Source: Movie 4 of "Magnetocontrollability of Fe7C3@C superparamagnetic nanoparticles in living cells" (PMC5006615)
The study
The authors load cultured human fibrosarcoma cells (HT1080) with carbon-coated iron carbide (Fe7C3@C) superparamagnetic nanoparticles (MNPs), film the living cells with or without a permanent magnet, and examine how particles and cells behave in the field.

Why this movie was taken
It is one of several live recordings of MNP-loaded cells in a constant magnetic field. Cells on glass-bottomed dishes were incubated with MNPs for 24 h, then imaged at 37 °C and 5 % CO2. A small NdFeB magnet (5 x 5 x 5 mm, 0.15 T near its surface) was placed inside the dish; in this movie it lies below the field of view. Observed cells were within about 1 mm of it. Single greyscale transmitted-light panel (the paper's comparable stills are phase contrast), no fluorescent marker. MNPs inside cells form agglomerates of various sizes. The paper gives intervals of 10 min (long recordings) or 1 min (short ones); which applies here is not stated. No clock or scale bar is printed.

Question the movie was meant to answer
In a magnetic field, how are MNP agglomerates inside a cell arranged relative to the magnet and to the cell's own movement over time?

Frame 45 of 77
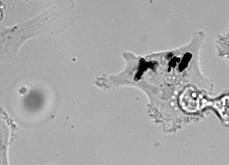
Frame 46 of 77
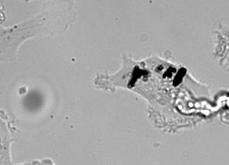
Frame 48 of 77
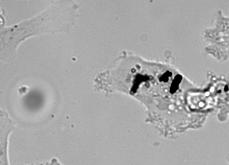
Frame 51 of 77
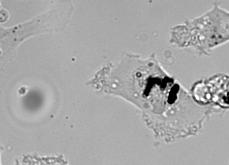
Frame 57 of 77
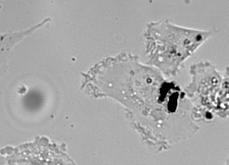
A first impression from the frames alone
Polarity reversal may be a delayed, stepwise response to collision with a dividing cell. Seen: the neighbour's lobe lies against or over the front side at 45, the adjacent far front corner collapses at 46, protrusion is first diverted toward the magnet side, then from about 53 the opposite end becomes the broad front and the cell leaves. Old-front ruffling was already fading by 41. The notes weighed the later lamella contact at 56, but this earlier collision precedes the widening. Established: contact inhibition of locomotion makes cells turn away after collisions. Inference: a mitotic or blebbing partner may trigger it, with an intermediate turn before full reversal.

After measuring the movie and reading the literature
Cell's turn may predate its dividing neighbour's hit
In one crawling cancer cell, most of the old front had gone quiet before a dividing neighbour landed on it, so that landing cannot have started the whole turn, but an earlier touch by the same neighbour, or no contact at all, could have.

The deciding test, how often cells reverse after touching a rounded neighbour versus untouched, cannot be run here: this is one event in one cell, with no frame interval stated. What can be tested is order.

The first reader's landmarks are real. A neighbour rounds up at 37-38, becomes a dumbbell at 45 and lays a lobe over the main cell; the far corner of the old front is gone at 46; the opposite end is a broad ruffling front from about 52.

But the landing at 45 comes too late to have started the whole sequence. The right edge lost its ruffles by 42-44, texture falling from 12-18 to about 5. The lower edge, supposedly diverted afterwards, was already advancing at 1.8 px/frame before and 1.6 after. Contact also began earlier than reported: lamellae touched at about 35, and the rounded cell abutted the front at 40-41.

That earlier abutment is the strongest rival. For it: mid-edge ruffles vanish within two frames, the lower edge advances faster at 41-45, corner texture rises again at 43-45 instead of fading steadily, and the opposite end gains ruffle texture only from about 49. Its extension before 45 is weak, about two standard errors, with none measurable over 41-45. Against it: ruffles at mid-height were fading by 38, and loss runs from far to near, ending beside the round cell, although the band next to that cell is contaminated by its rim. Local inhibition predicts the reverse order.

Counts do not help the collision idea. Of three front contacts followed in this cell, one was followed by reversal. Of five other movies, none shows the full event; two have a relevant contact, one giving a partial sideways turn with a spread daughter, one, not a front collision, giving none. Movie 3's single main cell changes heading with no visible contact, though perhaps on a different time scale.

The source passages I read do not describe this turn. The nearest study that I opened found repulsion of HT1080 cells by epithelial cells but not by each other; front shutdown and reversal without a partner is known in another line. What would be new is only a dividing, rounded partner, and its effect is untested.

I put a turn already in progress at about 50%, contact inhibition from the 40-41 abutment at about 32%, and the trigger at 45 as first proposed at about 5%.

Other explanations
(a) Contact inhibition by the dividing cell from its abutment at 40-41, completed by the lobe at 45 (about 32%). For: y64-84 ruffles vanish within 1-2 frames of abutment, the lower edge speeds up at 41-45, the corner goes one frame after the lobe, left-end ruffling rises from about 49. Against: ruffles at y54-64 are fading by 38, loss starts away from the contact and ends beside it. In the main cell, 1 of 3 front contacts I followed (lamella at 35, dividing cell at 40-45, upper neighbour at 55-67) was followed by reversal. HT1080-HT1080 collisions gave no repulsion in a dedicated study.
(b) The first reader's version, trigger at 45 (about 5%). Against: right-edge ruffles were gone and the lower edge was advancing before it.
(c) Spread-lamella contact at about 35, or the simultaneous tail tear, as a slow trigger (about 8%). The two coincide and cannot be separated here. Against: the right front advanced until about 41.
(d) Magnetic steering (about 4%). Against: the cell ends up going left and lower-edge advance stops near 54. The paper says mitotic cells move to the magnet; here the lobe moved sideways onto the cell.
(e) Artefact (about 1%): drift small, no splice.

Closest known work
Nearest: PMC6589087 (opened by keyword), collisions of HT1080 cells. Same: cell line, and front retraction and new protrusion are timed. Differs: spread partners, no division, no particles or magnet; repulsion was seen against HaCaT cells and not between HT1080 cells.
PMC5482063 (opened by keyword): contact collapses an osteoblast protrusion, then a distal one forms; differs in cell types and a minutes-fast sequence.
PMC3773336 (opened by keyword): standard steps of contact inhibition, and the warning that velocity changes also occur by chance.
PMC7153896 (opened by keyword): front shutdown then spontaneous reversal without a partner, about 100 min, in MDA-MB-231 on narrow lanes.
Left as new: only a dividing, rounded partner overlying the front. Five of my nine searches bore on this and returned no such report; title/abstract searches make that weak evidence.

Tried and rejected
Whole-cell segmentation merged the cell with neighbours; centroid and area not used, only left and lower edges kept. These include a frame-42 outlier on the left (82 against 92 and 88). Kymograph-line edge detection saturated or caught debris. Movie 3 tracker jumps with ruffle energy; indicative only. Best-fit breaks at 48 (left) and 54 (lower) are soft. The claims in my first draft that the rear clearly extended from 36 and that the corner was no longer ruffling were too strong and are withdrawn. No times in minutes are claimed.

